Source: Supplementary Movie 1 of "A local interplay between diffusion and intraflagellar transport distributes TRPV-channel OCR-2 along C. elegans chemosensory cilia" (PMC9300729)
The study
The authors use fluorescence microscopy in living C. elegans to ask how sensory transmembrane proteins move and are distributed in the cilia of chemosensory neurons. They look at the two pairs of phasmid cilia in the tail. Such proteins may diffuse in the membrane or be carried by intraflagellar transport.

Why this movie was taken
It is a first look at one candidate protein, the G-protein coupled receptor SRB-6, tagged with EGFP at its own gene (SRB-6::EGFP), to see whether it suits single-molecule work. Young adult hermaphrodites were immobilised with levamisole on an agarose pad and imaged by wide-field epifluorescence, generally with 100 ms exposures and gentle photobleaching. No mutation or stimulus is mentioned. Single greyscale panel; bright signal is EGFP fluorescence, but the paper does not identify the long bright line in the lower part of the field. The printed clock runs from 00:00 to 00:08 (units not printed, probably min:s) over 58 frames. Scale bar 1 µm.

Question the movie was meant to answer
How much SRB-6 signal is there in the phasmid cilia, where is it, and how does it move, if at all?

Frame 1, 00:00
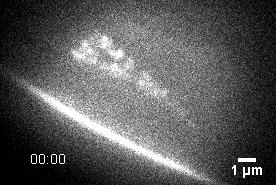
The phasmid neurons PHA and PHB are chemosensory cells in the worm's tail, and each left or right pair extends two cilia side by side through a channel of glial cells toward a pore in the cuticle. From other work, each cilium is about 8 µm long, with about 1 µm of periciliary membrane at its base (PMC11043347), then a transition zone that restricts entry, then an axoneme. Kinesin-2 motors carry intraflagellar transport trains toward the tip and dynein brings them back. SRB-6, a receptor that both neurons express and need to avoid toxic bacteria (PMC5584987), could ride these trains or diffuse in the membrane, and the movie probes which occurs.

At 00:00 SRB-6::EGFP is patchy. Its brightest clumps reach about twice the tissue background, and more where the display clips them. Two clumpy strands, probably the two cilia of one pair, converge into a single track that is clear to about 5.5 µm and faint to about 7.5 µm, near ciliary length. The separated, brighter end is probably the base, because the two phasmid cilia overlap distally (PMC11970479), but no marker confirms this here. The clumps could be receptor clusters, train-bound receptor or chance overlap of molecules, and one frame cannot show motion. The long bright line borders darker space, so it is probably autofluorescent cuticle rather than receptor.

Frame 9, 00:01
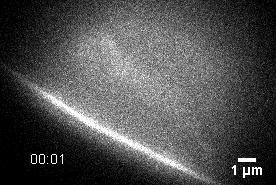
The ciliary SRB-6::EGFP signal loses its sharp structure by 00:01, but this probably isn't receptor leaving the cilia, since about half of the summed basal signal remains as haze. For roughly the first half second, the brightest clumps near the presumed base hold their places to within a few tenths of a micrometre. Retention in basal membrane could explain this. It does not by itself exclude train-bound receptor, because from other work trains assemble while parked at the base and cross the transition zone slowly (PMC11970479, PMC11043347). The weaker distal patches vary too much to track.

Over the next few tenths of a second, both strands turn hazy and merge while the haze in the tissue beyond the cilia brightens slightly. Membrane diffusion would spread receptor along each cilium, not into the space between them, and bleaching alone would leave dimmer but sharp clumps. The likeliest cause is a focal shift, perhaps with some bleaching, so this fading cannot be read as receptor turnover or exit. As the base blurs, a faint spot shows nearly 9 µm out, possibly a ciliary tip lying at another depth.

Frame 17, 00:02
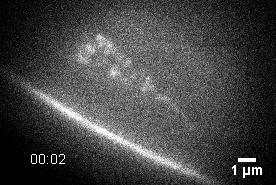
The receptor never left: SRB-6::EGFP reappears along both strands within about 0.3 s, supporting the earlier reading of a focal shift. Intraflagellar transport at around 1 µm/s could not refill several micrometres of cilium that fast, and receptor entering from the base would arrive in sequence.

The sharper view suggests an uneven distribution. Most signal lies in the presumed basal part, where clumps trace a broken outline about 1.5 µm across around a dimmer middle. This could include receptor lining a wide periciliary membrane, but two neighbouring ciliary bases fit better. Farther out, about 4.5 µm from the base, two patches sit side by side roughly 0.5 µm apart, as expected if both PHA and PHB carry receptor. Beyond them, a thin, faint curved line probably marks sparse receptor where the two cilia run together. While the base was blurred, a faint spot stayed nearly 9 µm out for most of a second, and it was lost as the base sharpened. It was probably a tip in another focal plane, since the last 1–2 µm of a phasmid cilium is commonly bent out of focus (PMC5331336).

After focus returns, the main clumps hold roughly in place, but this is too brief to exclude slow transport or diffusion of individual receptors.

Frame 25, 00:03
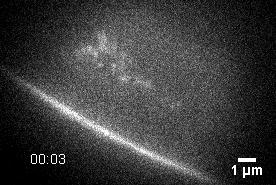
SRB-6 is probably rearranging locally within the membrane rather than moving steadily along the cilium. Over about a second, the presumed basal clumps break up, merge and change brightness between exposures. One bright basal spot lasts most of the interval, wandering within about 0.35 µm before dimming. A clump about 4.5 µm out lingers, while patches farther along flicker without a sustained march outward or back. From other work, a train beyond the transition zone would cover 0.5 µm or more in this time and a dynein-driven one about 1.7 µm (PMC5331336), so none of the prominent outer clumps behaves like steadily carried cargo. At the base, where trains park, stillness is less telling. Brief diffusion and changing overlap of several receptors could produce the shimmer, though photon noise and focus also contribute.

In the dim gap between two clumps on one side of the base, a faint dot appears just after 00:02 and keeps its place to about 0.1 µm. It may be receptor held near the transition zone, though nothing marks that zone here.

By 00:03 the base is dimmer and the fine distal line is lost except for a faint patch. The surrounding tissue dims too, though less, so bleaching, perhaps with a small focal change, is likelier than receptor exit. The signal remains richest basally and sparse distally.

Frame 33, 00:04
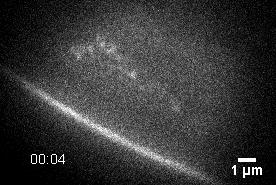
SRB-6 lingers at a few places along the cilium while it keeps shifting locally at the base. About 3.5 µm from the presumed base, a spot is present in almost every exposure for about a second and stays within roughly 0.2 µm. It stretches, falls to about half its brightness for one exposure, then sharpens again. Mammalian cilia give a scale for free movement: the receptor SSTR3 diffuses there at about 0.25 µm²/s (PMC3736543), so an unconfined receptor would typically wander about 0.7 µm in a second. Confinement or a pause therefore fits better than free diffusion or steady transport. The brief dimming means the spot could also be more than one receptor using one site.

A fainter patch recurs a little over 6 µm out and brightens near 00:04, so some receptor reaches the distal cilium. Other distal spots appear too briefly to give a direction.

At the base, the clumps reshuffle. One side of the outline breaks into small dots and is nearly gone by 00:04, while the other remains as a thin strand. The faint dot in the gap keeps its place until it drops out in the last exposure. Bleaching may be thinning the signal toward one or a few receptors per spot, but focus and photon noise also change these patterns.

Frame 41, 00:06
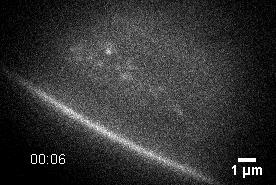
SRB-6::EGFP still occupies the whole cilium, but as separate spots that mostly jitter or linger. Within about 0.3 s of 00:04, the side of the basal outline that had nearly vanished returns as dots, and both strands look beaded as they converge distally, so focus or receptors moving in and out of view fits that loss better than bleaching. The spot about 3.5 µm out holds its place for about 0.3 s more and then is gone from one exposure to the next, as bleaching of one or a few molecules, or a quick hop, would do.

At the base, one bright spot persists for most of the last second and slides only about 0.2 µm toward the dendrite. The faint dot in the nearby gap stays within about 0.1 µm, so tail movement probably does not explain the slide. This receptor, or small cluster, is probably confined in basal membrane, though parked trains could also hold it.

Farther out, beyond about 4.5 µm, a faint patch shifts outward by roughly 0.7 µm in 0.6 s. That is near motor speed, but diffusion or a succession of receptors could mimic so short a run. Signal also recurs 6–7 µm out, supporting a distal population, though these could be different receptors each time.

The other basal patches have faded by 00:06, probably through bleaching and focus, leaving the surviving spots easier to distinguish.

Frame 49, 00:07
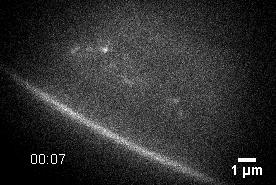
SRB-6 dwells at both ends of the cilium, while receptor in between stays mobile. The bright basal spot persists through the whole second, slips about 0.2 µm farther toward the dendrite and then holds within about 0.1 µm, so this receptor or small cluster is probably confined in basal membrane. Neighbouring spots recover and form a short row with it, so I overstated bleaching at 00:06. The faint dot in the basal gap, which had kept its place to about 0.1 µm for about 4 s, disappears shortly before 00:07. That is long enough for a free receptor to have wandered more than a micrometre, so this one was probably held, perhaps at the transition zone or a parked train. About 6.7 µm out, a compact spot remains nearly in place while it dims, which favours receptor lingering in the distal cilium over unrelated brief visits.

Midway, signal swells, splits into patches and thins within a few tenths of a second, probably through diffusion and changing overlap. Just short of the distal spot, the faint patch already moving outward before 00:06 continues for about 1 µm in 0.9 s, then slows or is lost among its neighbours. Together the steps span about 1.5 µm or more at roughly 1.1 µm/s, close to kinesin-2 speed. This is the best candidate for a directed run, but random diffusion of several faint receptors could produce the same line, so it does not establish intraflagellar transport.

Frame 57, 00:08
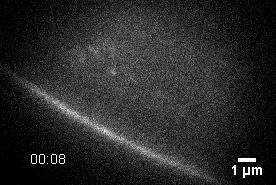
SRB-6 lingers again partway along the cilium while the signal at both ends weakens. About 3.5 µm from the presumed base, a patch stays within roughly 0.3 µm for most of a second and briefly sharpens into a spot. Signal lingered near this site around 00:04, so receptor may pause or be locally confined there. It then fades, and by 00:08 a spot lies almost 1 µm closer to the base. That could be inward movement, but a second spot had already appeared nearby, so identity is uncertain.

At the dendrite-side edge of the base, another spot holds its place for more than half a second before fading. The long-lived basal spot dims over about half a second. Basal signal then turns hazy before faint spots return, so bleaching and focus are likelier than exit. The distal spots fade too, and no second outward run follows, so the one that ended near 00:07 stays an isolated, unproven candidate.

Overall, SRB-6::EGFP is sparse, richest near the presumed base, and shows local jitter and pauses that fit diffusion with confinement better than steady transport. Occasional short bouts of transport remain possible, as for a receptor in mammalian cilia that mostly diffuses with brief directed runs (PMC3736543).

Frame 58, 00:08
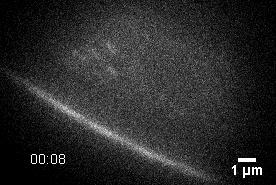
SRB-6 still occupies both sides of the presumed base as the movie ends, and it has barely moved along the cilium in this last fraction of a second. The patch nearest the distal end of the basal region stays within about 0.2 µm but stretches from a compact spot into a streak about 0.6 µm long. The strand that was only haze sharpens into a similar short streak, and fainter dots remain on the other, so focus probably explains more of the preceding dimming than bleaching does.

The streaks lie roughly along the cilium. Intraflagellar transport at 0.5–1 µm/s would smear a molecule by only about 0.1 µm in a 100 ms exposure, so fast membrane diffusion or several neighbouring receptors are likelier, though noise is strong. A faint signal about 1 µm farther out disappears without a trackable path. The movie thus ends with sparse, mainly basal receptor, too dim to follow single molecules reliably or exclude rare transport.

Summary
SRB-6 is a chemosensory receptor in phasmid ciliary membrane, where diffusion, confinement or intraflagellar transport could set its distribution. At 00:00, SRB-6::EGFP forms patchy clumps, densest near the presumed base and sparser along two converging strands. The signal blurs by 00:01 and returns within about 0.3 s, which fits refocusing better than receptor leaving and re-entering. By 00:02 the basal clumps trace a broken outline, paired patches mark two neighbouring cilia, and a thin line marks probable distal cilium.

From 00:02 to 00:05 the clumps reshuffle locally. One spot about 3.5 µm out stays put for more than a second, and signal recurs about 6 µm out. As bleaching probably thins the population, separate spots become easier to see. A faint dot in a basal gap keeps its place for about 4 s, until just before 00:07. Between about 00:05 and 00:07 one basal spot wanders less than 0.5 µm, and a distal spot lingers near 6.7 µm. One faint patch moves outward about 1.5 µm at roughly 1.1 µm/s before 00:07. By 00:08 only weak basal streaks remain. Local diffusion with confinement fits most of this behaviour.

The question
The movie answers this partly. SRB-6 signal is low: its brightest clumps are only about twice the tissue background at 00:00, though clipped there, and summed basal signal falls to about a quarter by 00:08. The amount cannot be converted to molecule numbers, because there is no calibration and focus and bleaching both change brightness. Location is clearer: receptor is richest near the presumed base (00:00, 00:02), with sparse signal partway along (00:04) and distally (00:02, 00:04, 00:07). Base and tip are inferred without markers. Motion is least certain: most spots jitter, linger or flicker. One patch runs outward near motor speed, but chance diffusion could produce such a line. Stillness at the base does not exclude train binding, because trains park there (PMC11970479). This favours diffusion with confinement, perhaps broken by short directed bouts, which short, noisy tracks cannot settle.

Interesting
1. Basal SRB-6 surrounds a dimmer middle at 00:00 and 00:02. Two neighbouring bases are likelier, since both PHA and PHB express it (PMC5584987) and two strands continue outward, but it may also line wide periciliary membrane. I am fairly sure of the pattern, less of its cause. Two-colour imaging with a transition-zone marker, single-neuron labelling and focal stacks would separate these.

2. Receptor is held at particular sites: a dot in a basal gap for about 4 s, and a spot about 3.5 µm along around 00:04, with signal there again near 00:08. These could be a barrier or pausing site, possibly the transition zone or a change in axoneme structure. I am fairly confident of the dwelling, not of its cause. Dwell-time maps aligned to such markers, in wild type and transition-zone mutants, would test it.

3. A patch runs outward before 00:07 and a distal spot lingers near 6.7 µm, perhaps through delivery and distal retention. Confidence is low to moderate. Tracking sparse receptors beside a labelled train protein, with acute motor inhibition, would show whether transport delivers or removes them.

